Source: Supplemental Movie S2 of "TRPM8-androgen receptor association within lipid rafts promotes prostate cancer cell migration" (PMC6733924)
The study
The authors use human prostate cancer cell lines to ask whether androgens, through the androgen receptor (AR), affect the TRPM8 channel and cell migration. They use calcium imaging, migration tracking and protein interaction assays.

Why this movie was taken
It belongs to the calcium imaging of PC3 cells overexpressing TRPM8 (PC3-M8), stimulated with 10 µM icilin, a TRPM8 activator, after 15 min with 10 nM testosterone. The companion movie shows cells not treated with steroid. The movie legend names only PC3-M8 cells, but the main text also cites this movie for cells co-expressing AR, so whether AR is present here is unsure. Cells are loaded with fluo-4 (green, brighter when cytosolic calcium rises). Single-panel confocal x-y time series, imaged at 1 Hz. The file has 1200 frames; playback timing, the moment of icilin addition and scale are not given.

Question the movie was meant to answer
How does cytosolic calcium behave over time in testosterone-pretreated cells exposed to icilin, and does it differ from cell to cell?

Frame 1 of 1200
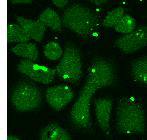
These PC3 prostate cancer cells are at or near rest, with cytosolic calcium low: fluo-4 is dim and fairly even across nearly every cell body, and no cell stands out as having a cell-wide rise. In cells generally, pumps at the plasma membrane and endoplasmic reticulum (ER) hold cytosolic calcium near 100 nM, against about a millimolar outside and a loaded ER store. TRPM8 is a non-selective, calcium-permeable cation channel; in prostate cells it has been reported at both the plasma membrane and the ER, so icilin could raise calcium by entry, by store release, or both. Icilin also needs some calcium to activate TRPM8 well, so small differences in starting state could shape each cell's response.

Fifteen minutes of testosterone is short for new gene expression, so the test is mainly of rapid steroid effects, either directly on the channel or through AR, if present.

The small intense spots, including a bar-like one across one cell, are probably dye trapped in organelles or stuck to debris, since free cytosolic calcium would not stay so sharply confined; some lie outside cells. Modest differences in dimness between cells may reflect dye loading, thickness or focus, so each cell is best judged against its own baseline.

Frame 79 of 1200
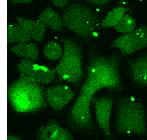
Several cells have begun to raise cytosolic calcium. After a nearly flat baseline, fluo-4 starts up near frame 70 in the large rounded cell and in others by frame 79. Distinct images lie at most two file frames apart, so each frame is 0.5–1 s at 1 Hz and this onset takes about 5–10 s. Cells that do not touch start within that window, which favours a common stimulus, probably icilin arriving, over a signal passed from cell to cell.

The responses are very unequal. The large rounded cell flares, the long bent cell and one cell of the upper pair rise moderately, a few others brighten slightly, and many stay at rest. Differences in TRPM8 level, ER filling or icilin arrival could explain this. Calcium-triggered release through IP3 receptors may amplify the strongest response.

Calcium is also uneven within cells. The flare is strongest on one side. The bent cell's broad end, no brighter than the rest of the cell at rest, has about doubled while its far tip has barely changed. That suggests local entry or release still spreading, though a nucleus there could contribute. The intense spots barely change, supporting trapped dye.

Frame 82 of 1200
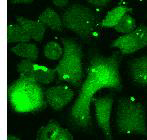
The responding cells are still on the rising phase: calcium is entering their cytosol faster than pumps and buffers can remove it. Within about 1.5–3 s, the long bent cell, the brighter member of the upper pair and the large rounded cell all climb further. The cell below the pair and the slender cell beside the bent one rise more modestly. Most upper-left cells stay near baseline, so the split between responders and non-responders is sharpening.

The dim partner in the upper pair does not follow its neighbour, which argues against rapid spread through contacts and for cell-intrinsic differences, perhaps in TRPM8 level.

In the bent cell the broad end is now near three times its resting signal, while the far tip is only about a tenth above its own. Because the far end was the brighter one at rest, greater thickness at the broad end cannot explain this. Calcium is probably rising there first and still reaching the tip. The rounded cell's brightest side now looks saturated, hiding any further rise there.

Testosterone has clearly not abolished responses to the presumed icilin; whether it reduces them needs the untreated movie.

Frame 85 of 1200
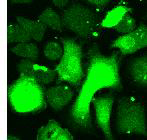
Calcium is still climbing, and steeply: within about 1.5–3 s the strongest responders go from moderate to beyond the display's range. Such acceleration fits more TRPM8 channels opening as icilin builds up, perhaps amplified by calcium-triggered ER release.

The upper pair's bright member reaches the ceiling almost as a whole, and the rounded cell's dimmer side catches up. In the bent cell the broad end clips first, then the stalk, and each stretch nearer the far tip doubles its own resting signal later than the one before. This is what calcium or calcium release spreading along the cell would produce; a uniform rise would lift every part by the same factor at once. Clipping hides the true peaks.

A second group is now clearly rising: the cell beside the bent cell's broad end, the slender cell and the cell below the pair. In the last, the narrow end and a round area, probably the nucleus, rise well before the far end, so its calcium increase also seems to start at one end. The dim partner and upper-left cells stay near rest, so responsiveness remains cell-specific.

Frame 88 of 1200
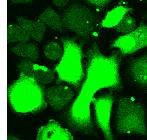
The second group of cells now makes the same steep climb as the first, about 3–6 s later. The cell beside the bent cell's broad end and most of the slender cell go from moderate to beyond the display's range, and the cell at the lower edge follows over much of its body. Its dark pockets stay dark, so they are probably vacuoles that exclude the dye. Unequal responders thus share a similar upstroke with different delays, as expected if each cell must open enough TRPM8 before calcium-triggered release, or more channel opening, speeds the rise.

The bent cell's far tip has now doubled its resting signal, about 3.5–7 s after the broad end did. The adjacent slender cell rose meanwhile, so late icilin arrival at the tip is unlikely to be the whole cause; calcium or its release probably spread along the cell. In the cell below the upper pair, the probable nucleus clips while the far cytoplasm still lags.

Two right-hand cells brighten modestly, perhaps late or weak responders. The dim partner and the large upper-left cell rise at most slightly, and the other upper-left cells remain near rest, so recruitment is still selective.

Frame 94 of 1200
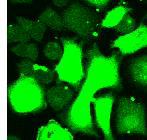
Responding cells are still gaining calcium, so entry and release continue to outpace removal over about 3–6 s. In the cell below the upper pair, the cytoplasm around the probable nucleus climbs to the display limit, erasing most of the contrast. The far end fills in last, completing a rise that began at the opposite, narrow end; the earlier gap therefore need not mean that calcium rose first in the nucleus.

The bent cell's far end and the slender cell's tail fill out as their thin margins become bright; the cells are probably not spreading this fast. A short bridge between these two also brightens, but both were already high, so it does not show calcium passing between them.

The two right-hand cells are now clearly responding, but more gradually than the earlier cells. They may have fewer active channels or weaker store release. Two further cells join slowly: the large upper-left cell, already about half above its resting signal over a probable nucleus, and the pair's dim partner, up by about a third. The smaller upper-left cells remain near rest.

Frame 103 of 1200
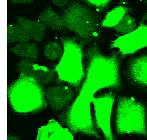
The two late right-hand cells now climb to the display limit too. They were delayed rather than weak, although their rise is still slower than in the first responders, about half as steep in display units. Over about 4.5–9 s, the lower one goes from moderate to mostly clipped, and the upper one clips over much of its visible body. They probably took longer to open enough TRPM8 for calcium-triggered ER release, or further channel opening, to take over.

In the lower cell, a round area, probably the nucleus, stands out and clips first. The surrounding cytoplasm then fills in, with the far upper end last. Dye-excluding organelles and a thinner edge could produce this order without a nuclear start or a travelling wave.

The slow responders keep rising without an upstroke: the large upper-left cell has doubled its resting signal, most over its probable nucleus, and the pair's dim partner is up by about half. The smaller upper-left cells still do not respond. The rounded cell and the pair's bright member dim slightly at their margins, but their clipped interiors hide any decline.

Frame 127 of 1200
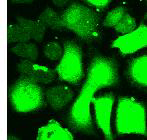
The earliest responders are now clearing calcium while later cells are still gaining it, over about 12–24 s. The upper pair's bright member falls fastest, mostly late in the interval, leaving a round brighter centre, probably its nucleus. The rounded cell, the bent cell and the cell beside its broad end drop out of clipping from their margins inward, as expected if thin edges fall below the display limit first; this need not be a wave or cell shrinkage. Pumps are probably outpacing a falling supply, through store depletion or TRPM8's known calcium-dependent desensitization (PMC7153793). Because others still rise, icilin washout is unlikely.

The two right-hand cells fill to the limit; the slender cell and the cell below the pair stay clipped, and the lower-edge cell is bright over most of its body.

The large upper-left cell keeps climbing steadily, to about four times its resting signal over a probable nucleus, while the pair's dim partner rises ever more slowly towards a plateau. The smaller upper-left cells show no response.

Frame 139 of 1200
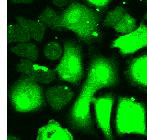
Calcium clearance is now spreading through the responders, over about 6–12 s. The upper pair's first responder drops close to rest while its partner simply holds its plateau and so becomes the brighter of the two. One of two touching cells clearing while the other does not argues further against strong coupling or icilin washout, and suggests that each cell sets its own balance of supply and removal.

The rounded cell, the bent cell and the cell beside its broad end decline gradually. In the rounded cell, the side that flared first stays bright longest; it was already the brighter side at rest, so thickness or dye explains part of this. The bent cell's stalk drops out of clipping while both ends remain near the limit and nearly equal. On the rise the broad end was far ahead of the tip, so that lead was a real calcium difference rather than a fixed brightness difference.

The slender cell and the cell below the pair begin to fade at their edges, while the lower right-hand cell stays clipped. The large upper-left cell still rises slowly without a steep upstroke.

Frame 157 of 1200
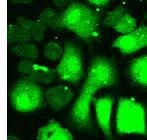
Net calcium removal now extends to the later responders over about 9–18 s. In the cell below the upper pair, the cytoplasm leaves the display limit first at its far end, then around a round, still-bright area, probably the nucleus. The nucleus is now only modestly brighter than the cytoplasm beside it, much less so than during the rise at similar nuclear brightness. The fall is therefore nearly uniform across the cell, with a small steady nuclear excess, whereas the rise swept from one end. Bright specks emerging in that cytoplasm are probably dye in organelles.

The slender cell, the lower-edge cell and the upper right-hand cell, one of the last to rise, fade from their margins, while the lower right-hand cell stays largely clipped. The bent cell loses more calcium, its broad end still brightest. The rounded cell falls only slightly, so some entry or release probably continues against the pumps.

The pair's late partner and the large upper-left cell edge upward, still without an upstroke; the other upper-left cells stay near rest.

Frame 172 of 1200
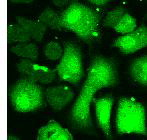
Calcium clearance now dominates in nearly all strong responders over about 7.5–15 s. In the cell below the upper pair, the probable nucleus gradually drops out of clipping while the cytoplasm around it keeps dimming. Both compartments therefore lose calcium in parallel, though the nucleus stays brighter, so slower nuclear clearance is not needed to explain its persistence.

The upper right-hand cell loses most of its clipped area, and the lower one finally begins to fade from its margins. The rounded cell, an early responder, falls only slightly. Recovery thus does not simply follow the order of onset; cells probably differ in pump capacity, ER refilling or TRPM8 desensitization, although clipping hides their true peaks.

The pair's first responder stays near rest without a second rise, so it shows no oscillation so far. Its late partner edges up again, suggesting continued slow entry or release, while the large upper-left cell's slow rise seems to have levelled off.

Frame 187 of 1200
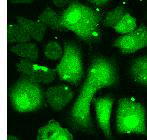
The last strong responders to recover are now clearing calcium, and the lower right-hand cell leads the change over about 7.5–15 s. Its cytoplasm drops out of clipping from the upper end and margins, fastest late in the interval, leaving a sharply round area that is probably the nucleus. That area clipped first on the rise and now clears last, and its brightness relative to the cytoplasm is about the same as it was on the rise. In this cell, a steady brightness difference explains the order better than a travelling wave.

The upper right-hand cell falls further, exposing bright specks that are probably dye in organelles. It is now well ahead of its lower neighbour, although both rose late. The slender cell and the cell below the pair also keep fading.

The bent cell, the cell beside its broad end and the rounded cell change little and stay well above rest. Their removal is probably nearly matched by residual entry or release, giving a slow tail. The pair's late partner holds its plateau and the large upper-left cell only begins to slip, so supply still roughly matches removal in these slow responders and the stimulus may persist.

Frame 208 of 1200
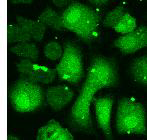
Calcium removal now brings the last clipped region of the lower right-hand cell back into range. Its probable nucleus shrinks out of clipping and then dims over about 10–21 s, while the surrounding cytoplasm keeps falling. Both fade smoothly together, as expected if nuclear calcium drains through the pores to the same pumps; the nucleus keeps nearly twice the cytoplasmic signal.

The slender cell, the cell below the upper pair and the upper right-hand cell also decline further. The bent and rounded cells lose less, so some supply still opposes removal there. The quiet cells do fade in step, but slowly: they are about a tenth below their starting level, and only about 1% of that falls in this interval. Bleaching or a focus change could cause this shared drift, which is far too small to explain the responders' falls.

The large upper-left cell now clearly falls, most in its probable nucleus, which weakens the case for a persisting stimulus. The pair's late partner still holds its plateau, though, so a simple washout remains doubtful. No recovered cell shows a second rise, so there is still no sign of oscillation.

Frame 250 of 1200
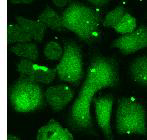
Calcium clearance has now reached the last cell that was holding out: the upper pair's late partner leaves its plateau and loses about a sixth of its signal over some 21–42 s. With both slow responders now falling, their behaviour no longer argues against icilin washout, although TRPM8 desensitization or store depletion fits equally well. The pair's first responder is unchanged, with no second rise.

The large upper-left cell and the lower right-hand cell fall by about a third, in probable nucleus and cytoplasm alike. The nuclei look less prominent only because the whole cell is dimmer: the ratio of nuclear to cytoplasmic signal hardly changes. Nuclear and cytoplasmic calcium therefore fall together, and this stretch does not separate brighter nuclear fluo-4 from thickness.

The slender cell, the bent cell's broad end and the cell beside it also lose about a sixth to a fifth. The rounded cell and especially the bent cell's far end lose less, so residual supply probably still opposes their pumps. The quiet cells slip by a few percent together, much less than the responders. There are no clear oscillations.

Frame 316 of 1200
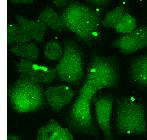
Calcium is still being removed from most responders, over about 33–66 s. The lower right-hand cell, the slender cell, the cell beside the bent cell's broad end and the pair's late partner all dim, by about a sixth to a third, as expected when pumps outpace a smaller residual entry or release. Quiet neighbours fade in step too, but only by about 2% here, so bleaching or focus is at most a small part of these falls.

The bent cell's two ends part company. The broad end loses about a fifth, while the far end stops falling and briefly rises by about a tenth before easing back, ending as the brighter of the two. Calcium supply has probably been renewed locally at the far end while the broad end recovers, though a local change in thickness or focus could contribute. A fixed brightness difference along the cell cannot explain a reversed order.

The pair's first responder and the small upper-left cell beside the large one slip slightly rather than recover, and no cell makes a new upstroke. The rounded cell stays brightest, still recovering slowly.

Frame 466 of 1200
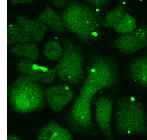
Most responders are still draining calcium over about 75–150 s, so the pumps keep a small net advantage. Recovery is not entirely smooth: the slender cell makes a small bump of about a tenth early in the interval and then falls faster, which suggests a brief renewal of entry or release, well short of the first upstroke. The cell beside the bent cell's broad end changes most and is now slightly below its own level before icilin, as the quiet cells are. The lower right-hand cell is back at its starting level, and the large upper-left cell keeps fading.

In the bent cell, both ends lose calcium signal but the far end stays brighter. In the cell below the upper pair, nucleus and cytoplasm fall by similar proportions, so the fading nuclear contrast mostly reflects a dimmer cell. The quiet cells lose only about 2%, arguing against general bleaching or a large focus shift here.

The rounded cell remains brightest, still well above its own resting level, when it was no brighter than its neighbours. Heavier dye loading cannot explain that; persistent entry or weak removal probably does, unless the cell has thickened. Overall, these cells show single large transients with cell-specific tails, not clear oscillations.

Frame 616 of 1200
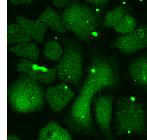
The cells have settled close to a new steady state, with calcium entry or release nearly matching removal. Over about 75–150 s, fluo-4 changes are slight and gradual, and no cell makes a second upstroke. The cell beside the bent cell's broad end and the large upper-left cell lose a little more signal, the slender cell hardly changes, and the probable nucleus of the cell below the upper pair begins to brighten by about a tenth.

The upper pair's members grow more alike, as expected if both approach similar resting calcium after their very different transients. The quiet cells are now flat, so their earlier shared fade has stopped.

The new balance does not always lie at the starting level. The rounded cell loses only a little and stays clearly above its own signal before icilin, and so does the bent cell's far end. Because each is compared with itself, unequal dye loading does not explain this. A maintained calcium leak or residual TRPM8 activity would, although a cell that has become thicker at this focal plane could also look brighter.

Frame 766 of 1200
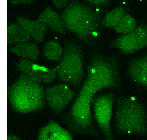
The slender cell is gaining calcium again, so entry or release there has begun to outpace removal. Its fluo-4 signal climbs by about half over roughly 75–150 s, mostly gradually but with a clearer step just before the end, and nothing like the steep first upstroke. My view that the cells had settled was therefore too general. Store-operated entry, a partly refilled ER leaking calcium, or TRPM8 recovering from desensitization could each drive this. Its outline changes little, so contraction or thickening is unlikely to account for so large a rise.

It is not alone. The lower-edge cell rises by about a third, and the cell below the pair, the lower right-hand cell and the rounded cell by 10–20%. The quiet cells stay within about 1% of their earlier level, and the adjacent bent cell shows almost no net change. This argues against drift of focus or illumination across the field and against renewed icilin acting equally on all cells. Only cells that responded before are drifting up, each at its own pace. Slow second rises are not yet an oscillation.

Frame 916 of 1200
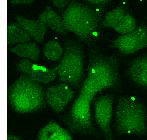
The slender cell's second calcium rise has reversed, making it a small, slow transient: removal again outpaces entry or release. Its fluo-4 signal drops early, then declines more gradually over about 75–150 s, while its outline hardly changes. My summary of single transients therefore does not hold strictly for this cell, though a weak repeat is not a regular oscillation.

Other cells make small transients of their own. The lower-edge cell peaks early and falls back, and the upper pair's first responder rises by about a fifth and returns to its starting level within the interval, its first clear second rise. The bent cell brightens in the second half, most at its far end, and is already past its peak, which suggests renewed entry or store release.

The lower right-hand cell rises by about a fifth, most in its probable nucleus, and the cell below the upper pair continues upward. The rounded cell changes little, and the quiet cells stay flat. Such unsynchronised drifts in former responders favour cell-by-cell store refilling, store-operated entry or residual TRPM8 activity over a new shared stimulus.

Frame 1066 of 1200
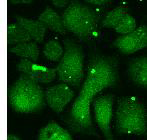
The slender cell is gaining calcium again, its second slow rise since the signal settled, so entry or release once more outpaces removal. Over about 75–150 s, fluo-4 climbs unevenly by about a fifth. "A weak repeat" no longer describes this cell: it now shows slow, irregular fluctuations. ER refilling and leak, store-operated entry, or TRPM8 cycling in and out of desensitization could each drive them. Two small rises still do not establish a regular oscillation.

The bent cell's earlier rise has reversed: its far end dims mostly in the first third of the interval, then stays lower, so that rise was probably calcium rather than a lasting change in thickness. The lower right-hand cell continues its rise by another fifth, most in its probable nucleus, and the cell beside the bent cell's broad end brightens by about a tenth. The lower-edge cell keeps falling, and the upper pair's first responder dips by about a tenth late on. The rounded cell hardly changes, and the quiet cells are flat. Neighbours moving in opposite directions again point to cell-by-cell calcium balance, not a shared stimulus.

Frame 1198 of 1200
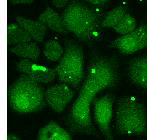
The lower right-hand cell loses the calcium it had slowly regained, then turns up again at the very end. Its fluo-4 signal falls by about a fifth, mostly in the middle of some 66–132 s, and recovers part of that. The slender cell first sags slightly, then brightens to about a tenth above its earlier level, continuing its irregular fluctuation. The cell below the upper pair, the cell beside the bent cell's broad end and the large upper-left cell also rise by about a tenth, while the bent cell dims slightly and the rounded cell gains little and stays bright. The quiet cells rise by only a few percent. Former responders thus keep adjusting their own balance, which favours store refilling, leak or residual TRPM8 activity over a shared stimulus, although small focus changes could contribute.

Over the whole movie, these testosterone-pretreated cells range from almost no response to a steep, clipped calcium rise with staggered onset and a long tail, followed only by weak, irregular fluctuations. In the companion movie of untreated cells, most responders instead return to the display limit one or more times. That fits testosterone suppressing repeated release, but each condition is a single field, and whether AR was involved cannot be told.

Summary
Icilin opens TRPM8, a calcium-permeable channel that can sit at the plasma membrane and ER. Cytosolic calcium then reflects entry and release against removal by pumps. Distinct images lie at most two file frames apart, so at 1 Hz each frame is 0.5–1 s and the movie lasts about 10–20 min. The cells rest until about frame 70 (35–70 s). Fluo-4 rises by frame 79, presumably as icilin arrives, and strong responders climb beyond the display range within seconds. Others follow by frame 103 (about 50–100 s), the large upper-left cell and the upper pair's late partner rise slowly from about frame 90, and several upper-left cells never respond. The pair's first responder is nearly back to rest by frame 139 (70–139 s), and most strong responders are clearing by frame 172. Store depletion, TRPM8 desensitization or icilin washout could limit supply; the movie cannot separate them. By frame 466 most cells are dim, but the rounded and bent cells stay above their own resting level. From about frame 600 to the end, many former responders, notably the slender cell, drift up or fluctuate weakly while the quiet cells stay nearly flat.

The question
Largely answered for this field. In testosterone-pretreated cells, calcium makes one large transient with a slow decline (frames 79–616), and no region that clipped returns to the display limit; later rises are weak and irregular. Cells differ clearly in whether they respond, in delay and steepness (frames 79–139), in recovery (127–466) and in later fluctuations (616–1198). The companion movie of untreated cells behaves differently: most of its responders fall and climb back to the display limit, in some cells several times, typically 130–400 frames apart. Testosterone is therefore associated with loss of repeated large transients, not of the first response. Clipping hides first-peak sizes in both movies, so these cannot be compared. Each condition is one field, the untreated one is sparser, icilin timing is inferred, and AR status is unsure, so neither cause nor AR involvement is settled. A vehicle control and TRPM8 block are also missing. In other work, testosterone activates purified TRPM8 directly and added AR reduces that activity (PMC4627303).

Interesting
1. One surge instead of many. Untreated cells repeat full-size transients; treated cells do not. Less TRPM8 activity, poorer store refilling or faster desensitization could explain it. The contrast is clear, the cause a guess. Test: replicate fields with vehicle, AR-negative and AR-positive cells, and ER calcium imaging.

2. Two response styles. Some cells wait, then surge; the large upper-left cell and the pair's late partner climb slowly without an upstroke. A threshold for calcium-triggered release could separate them. The pattern is clear, the mechanism a guess. Test: calcium-free medium, IP3-receptor block or store depletion, with tagged TRPM8 measured in each cell.

3. Calcium starts at one end. The bent cell's broad end doubles its signal about seven frames (3.5–7 s) before its far tip, though both fall together; the cell below the pair also rises from one end. Spreading release or clustered channels could do this. Fairly sure of the lag, unsure of its source. Test: faster line scans along the cell with unsaturated gain, and IP3-receptor block.

4. Late drifts only in former responders. The slender cell rises, falls and rises again (frames 616–1198) and others make small bumps at their own times, while quiet cells stay within a few percent. Store refilling, store-operated entry or TRPM8 recovery could drive this. Fairly sure of the drift, unsure of its cause. Test: ratiometric imaging with late TRPM8 or Orai block.

